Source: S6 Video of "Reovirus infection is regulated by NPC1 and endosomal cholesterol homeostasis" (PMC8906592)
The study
The authors ask whether NPC1, a cholesterol transporter of endosomes and lysosomes, has a role in reovirus infection. They compare wild-type human brain microvascular endothelial cells (HBMECs), NPC1 knockout cells (KO), and knockout cells given back a functional NPC1 (KO+), step by step through virus entry.

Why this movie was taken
It is the KO+ member of a set of three tracking movies (WT, KO, KO+). Alexa 647-labelled virions (10,000 particles per cell) were adsorbed at 4°C for 45 min to synchronise infection, then imaged live by fluorescence microscopy about every 25 s from 0 to 36 min. This is a single panel showing computed tracks (Icy spot tracking, about 7 pixels per spot), not raw fluorescence. The green outline is the cell contour used as region of interest. Track colour gives time, from yellow (0) through green, blue and purple to red (36 min); the full set of tracks appears in both the first and last frames. The small circles are not explained; they probably mark spots detected in the current frame. No nucleus or membrane is labelled. Scale bar 10 µm.

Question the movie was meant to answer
Where and how do virus particles move in an NPC1-complemented cell over time?

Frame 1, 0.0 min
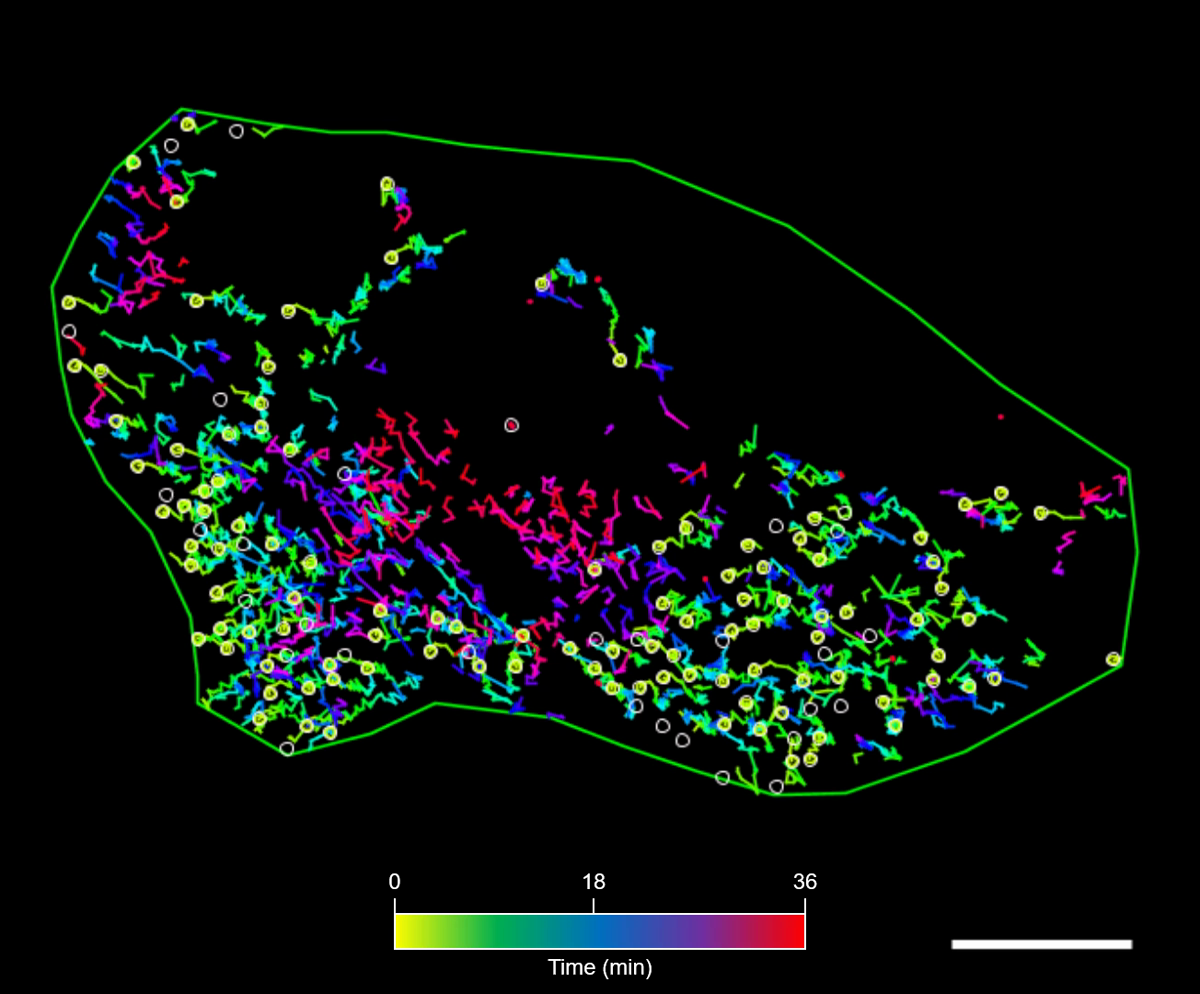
Reovirus is a non-enveloped double-stranded RNA virus. In other work it binds surface receptors such as JAM-A, enters by endocytosis and uses microtubules and dynein-1 to pass through early and late endosomes, where cathepsins strip its outer capsid before the transcriptionally active core breaches the membrane [PMC7065821]. NPC1 exports cholesterol from late endosomes and lysosomes, so its loss could disturb the traffic or membranes that the virus depends on. This knockout endothelial cell has NPC1 restored, so the movie tests whether particle movement resembles that of wild type. The label follows capsids and cannot by itself show uncoating or core escape.

Adsorption in the cold should have held virions at the surface, with warming releasing uptake. At time zero, virions are scattered through the two broad lobes and along the margins, with few in the central cytoplasm. Brightfield of the same recording shows a rounded cell resting over the other, less dense lobe, and the drawn outline running past the visible cell edge on the track-poor side, so emptiness there is partly not cell. The whole set of tracks is already drawn: many of the latest cluster centrally, bordering a track-poor area that is probably the nucleus, though none is labelled. Most paths are short and crooked.

Times here follow the movie's even scale. The recording's own clock shows steps of 23 s until 20 min and then 60 s, so mid-movie labels run late by up to about 7 min.

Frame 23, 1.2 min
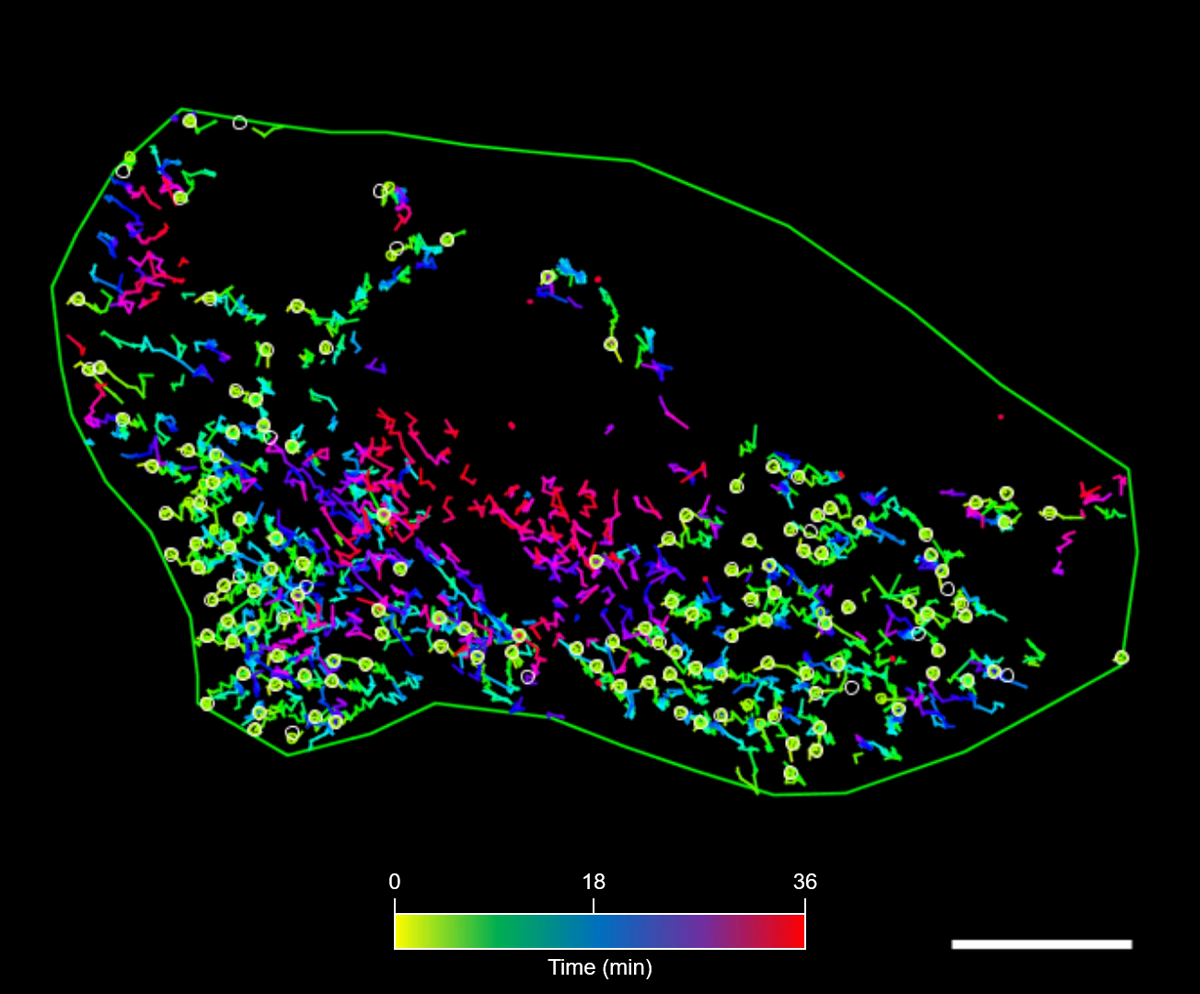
Most virions are still near where they bound, as expected when warming has only just begun to release uptake. The circled detections remain spread through the two lobes and along the margins, and the central zone where late tracks cluster stays sparsely occupied. Particles that can be followed moved only about 0.3-1 µm. Some near one margin stepped inward, while others at the opposite end shifted slightly outward; cell landmarks in brightfield moved about 0.4 µm the same way, and once that drift is allowed for there is no net inward movement.

Such slow, undirected steps fit virions wandering on the membrane, or held in coated pits or new endosomes beneath it, better than sustained microtubule transport, which carries reovirus at about 0.9 µm/s in neurons [PMC7065821]. Surface and internalised particles look alike here, and sampling every 23 s (this frame is 0.8 min on the recording's clock) could miss brief runs. Several isolated detections without an early track have gone. The one in the track-poor area sits on a spot fixed in the camera image and was not a virion; the others were perhaps loosely bound or out-of-focus particles.

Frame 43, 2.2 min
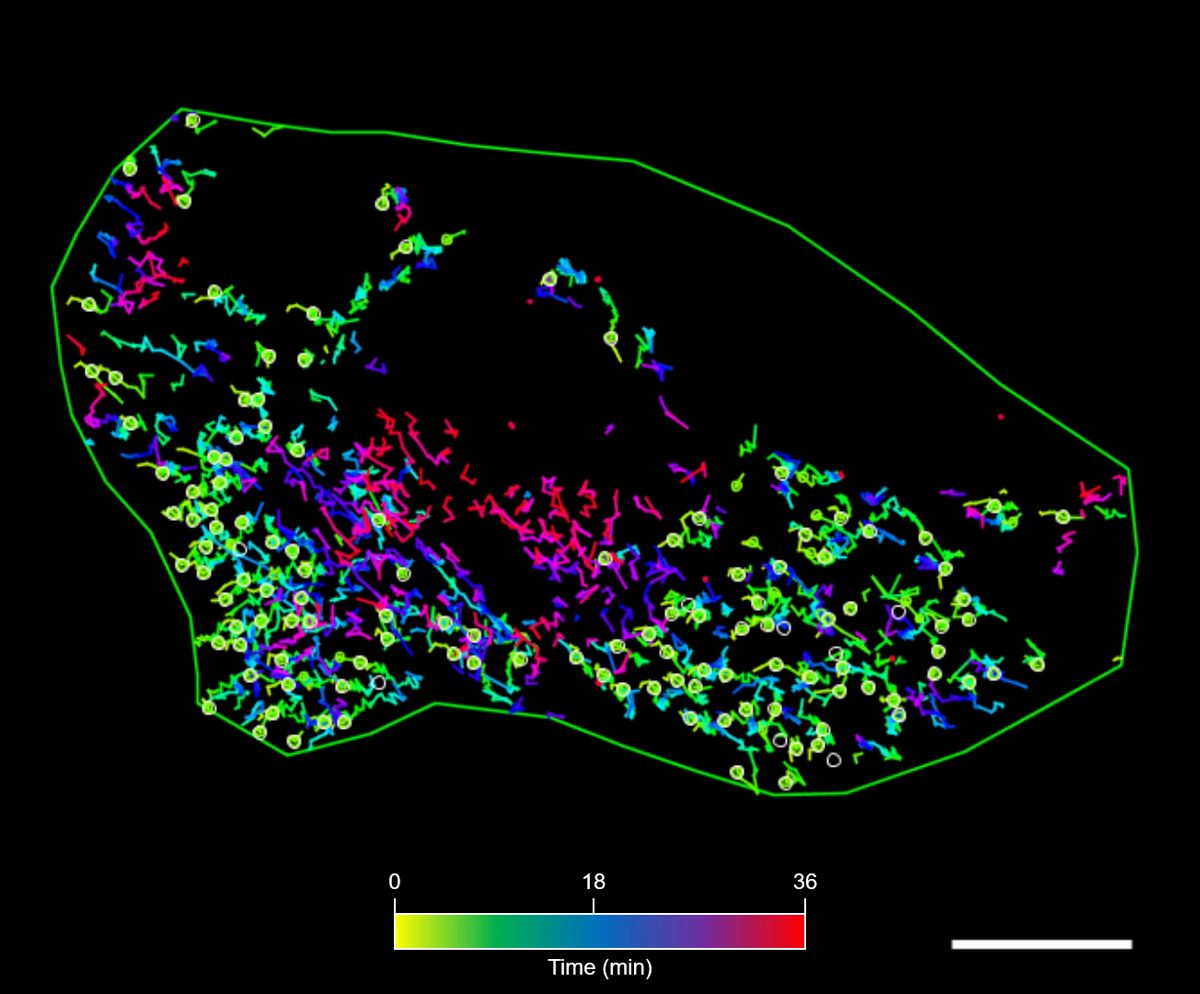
Virions are still at the periphery, making short moves that do not yet amount to inward transport. Most that can be followed shifted 0.1-0.5 µm in this minute, and the central zone of late tracks stays nearly empty. A few near the margin of the denser lobe advanced 0.7-1 µm toward the interior. In the other lobe, several particles moved the same way across the field, which for them is outward or sideways.

A small shift of about 0.3 µm is shared by many virions in both lobes, so part of the inward and outward stepping described earlier may be whole-cell or stage drift. The larger advances exceed it, but could still be membrane wandering, actin-driven surface movement or brief carriage of a new endosome.

A marginal particle is no longer detected, while new detections start elsewhere near the edge. Detachment, late arrival and focus changes could each explain such turnover, so it is not evidence of uptake.

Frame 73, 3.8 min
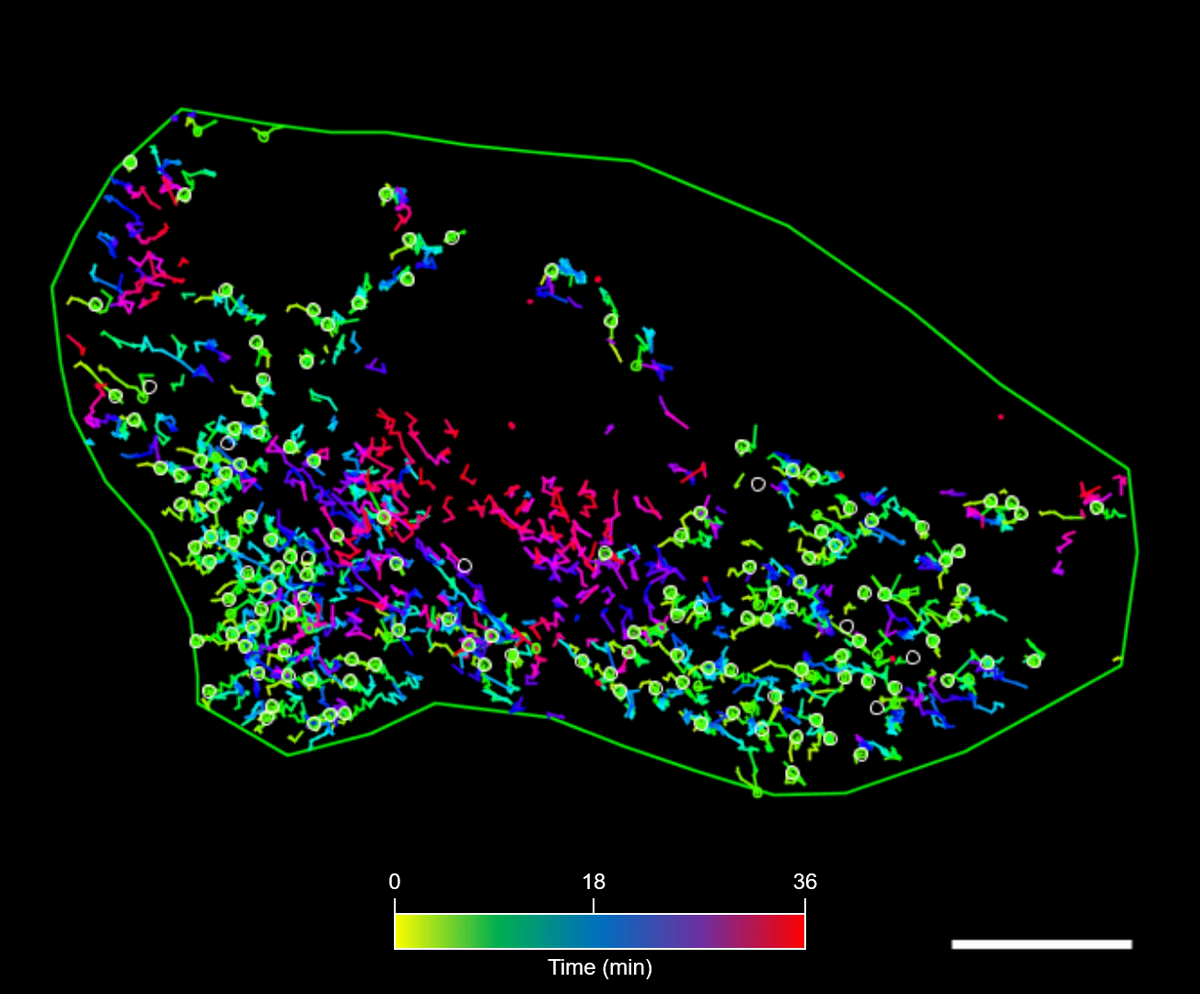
Virions still show no net inward transport at nearly 4 min, and the central zone of late tracks holds only a few detections. Particles in both lobes and on the opposite side of the cell again shift about 0.3-0.5 µm the same way, and brightfield landmarks shift with them, so this part is whole-cell or stage drift.

A few virions move well beyond that drift, in opposing directions. One near the margin of the denser lobe steps inward nearly 2 µm by 3.3 min, then pauses. Another, at the far end of the other lobe, travels about as far outward, and a third steps outward to the contour and is then no longer detected. At roughly 0.03-0.04 µm/s on the recording's clock, these moves could reflect actin-driven surface movement, membrane wandering or brief carriage in endosomes.

New detections beside the track-poor area have no visible path from the edge, so they probably came into focus there or were newly linked by the tracker; they do not demonstrate inward transport.

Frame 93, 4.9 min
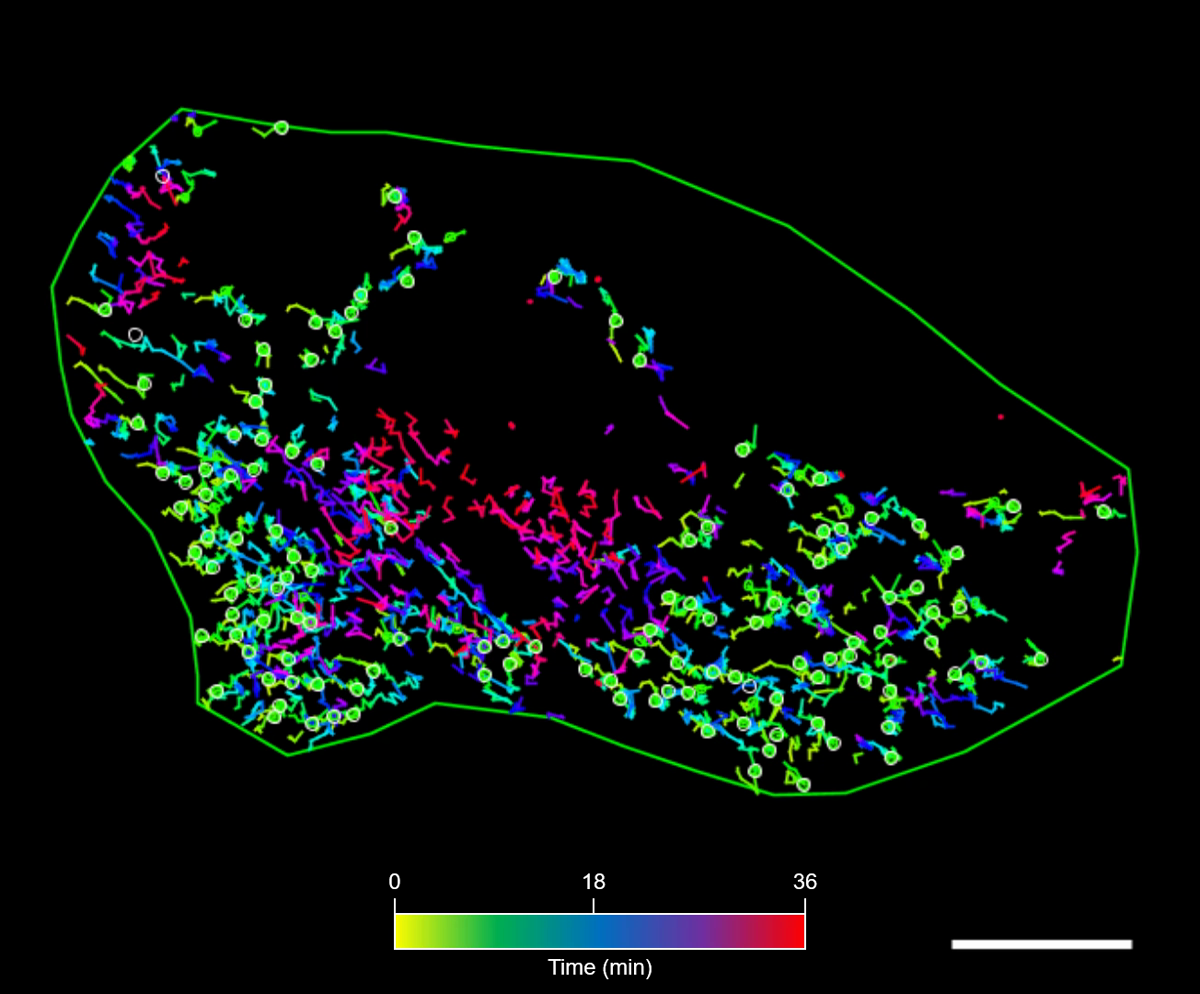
Virions still show no net inward transport at nearly 5 min, so most are probably at the surface or in coated pits or young endosomes near it. Those I can follow mostly shift about 0.2-0.6 µm, often in the same direction as before on both sides of the cell, so drift still accounts for much of this movement.

One isolated detection beside the late-track zone and another within it have gone, and a brief new one appears and vanishes. This turnover favours focus changes or false detections over virions delivered inward.

The tracker picks up a particle again about 1 µm inside the contour, where one had stepped outward and disappeared. If it is the same particle, its earlier loss was a detection gap rather than detachment, and its inward return fits surface wandering, though early uptake is possible. A nearby virion instead moves almost 1 µm toward the edge, so motion there has no common inward direction.

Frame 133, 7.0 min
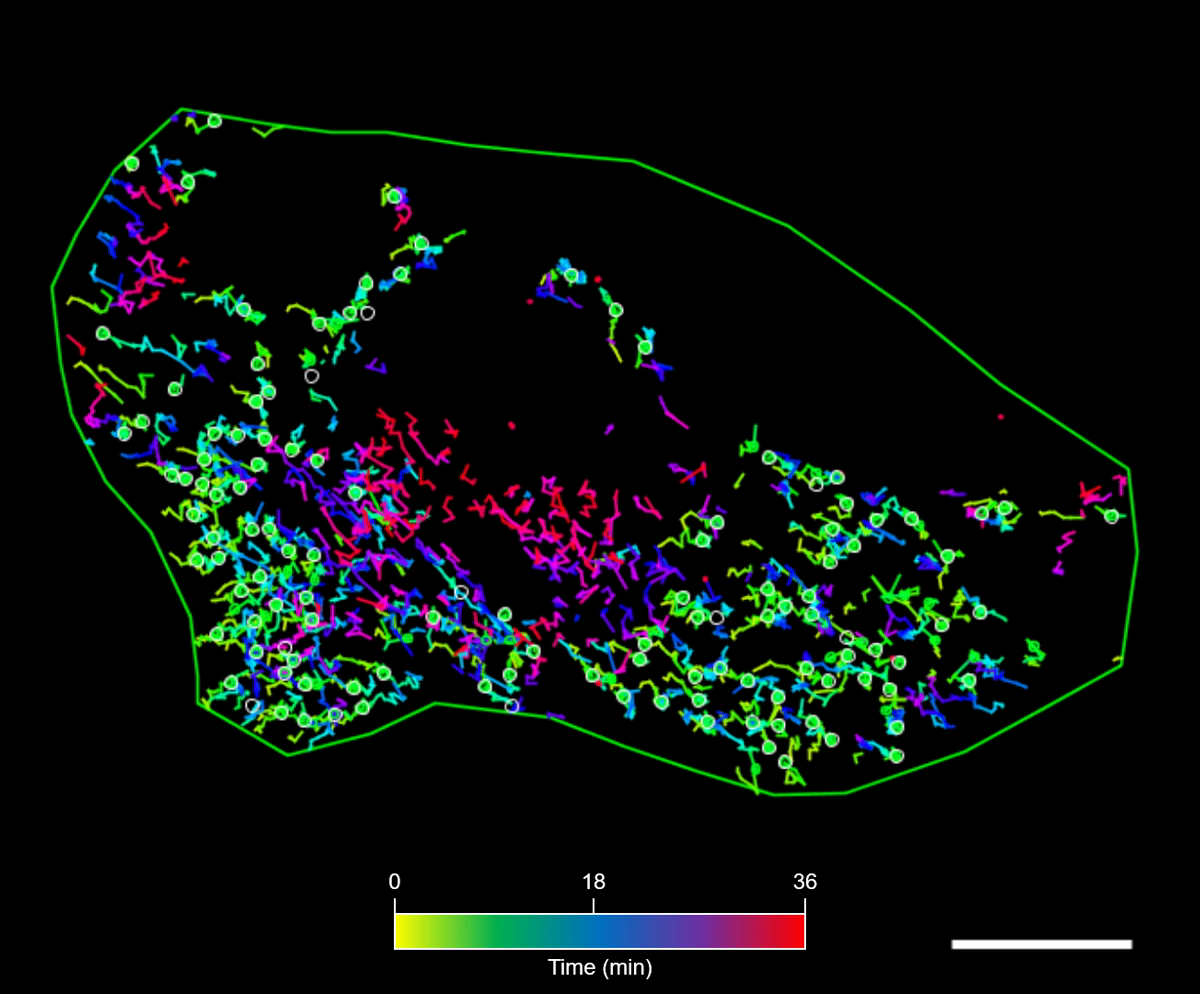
Reovirus still shows no collective movement inward at 7 min, and most virions are probably still at the cell surface or in new endosomes just beneath it. The zone of late tracks remains nearly empty, and most particles that can be followed moved under 1 µm in about 2 min.

Some virions at the denser lobe's margin advance 0.7-1 µm inward, but many in the other lobe shift about 0.5 µm the same way across the field, which is outward for them. Others between the denser lobe and the track-poor area barely move. A uniform stage shift therefore does not explain this interval well, and local cell deformation or particle movement must contribute.

One marginal virion in the other lobe appears to step inward about 1.6 µm, pausing midway. This could reflect early endosomal carriage or surface movement. Two other marginal particles drop out, one after moving inward, without showing whether they were internalised. A brief detection in the track-poor area has no path leading to it, so it is not evidence of delivery.

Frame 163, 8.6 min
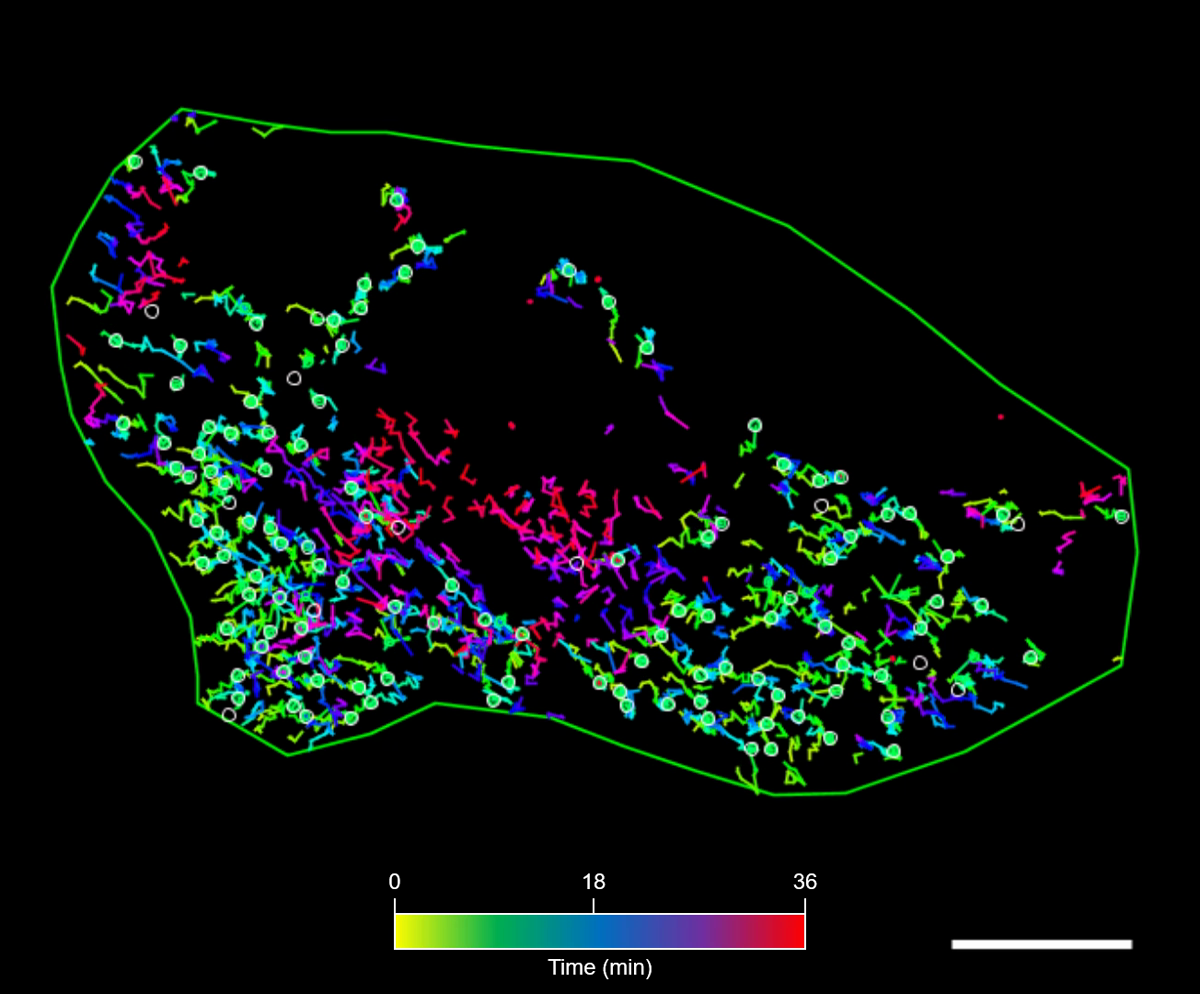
Most virions remain where they bound, but a few at the outer end of the denser lobe now make clearer inward steps. One barely moves until 8.1 min, then advances about 0.8 µm. Another jumps about 1 µm between 7.5 and 8.1 min, and a third appears to move about 1.6 µm inward over roughly a minute. Such pause-then-step motion would fit newly formed endosomes being carried briefly, though surface-bound virions dragged by cortical actin could do the same.

These steps share a direction across the field with smaller moves in the other lobe, where two virions near the cell's edge drift 0.5-0.9 µm outward. Drift or cell deformation may therefore contribute, and there is still no convergence on the cell centre.

Two tracked particles now persist across successive frames in the zone of late tracks. Neither has a visible path from the periphery, so virions moving into focus explain them as well as delivery does.

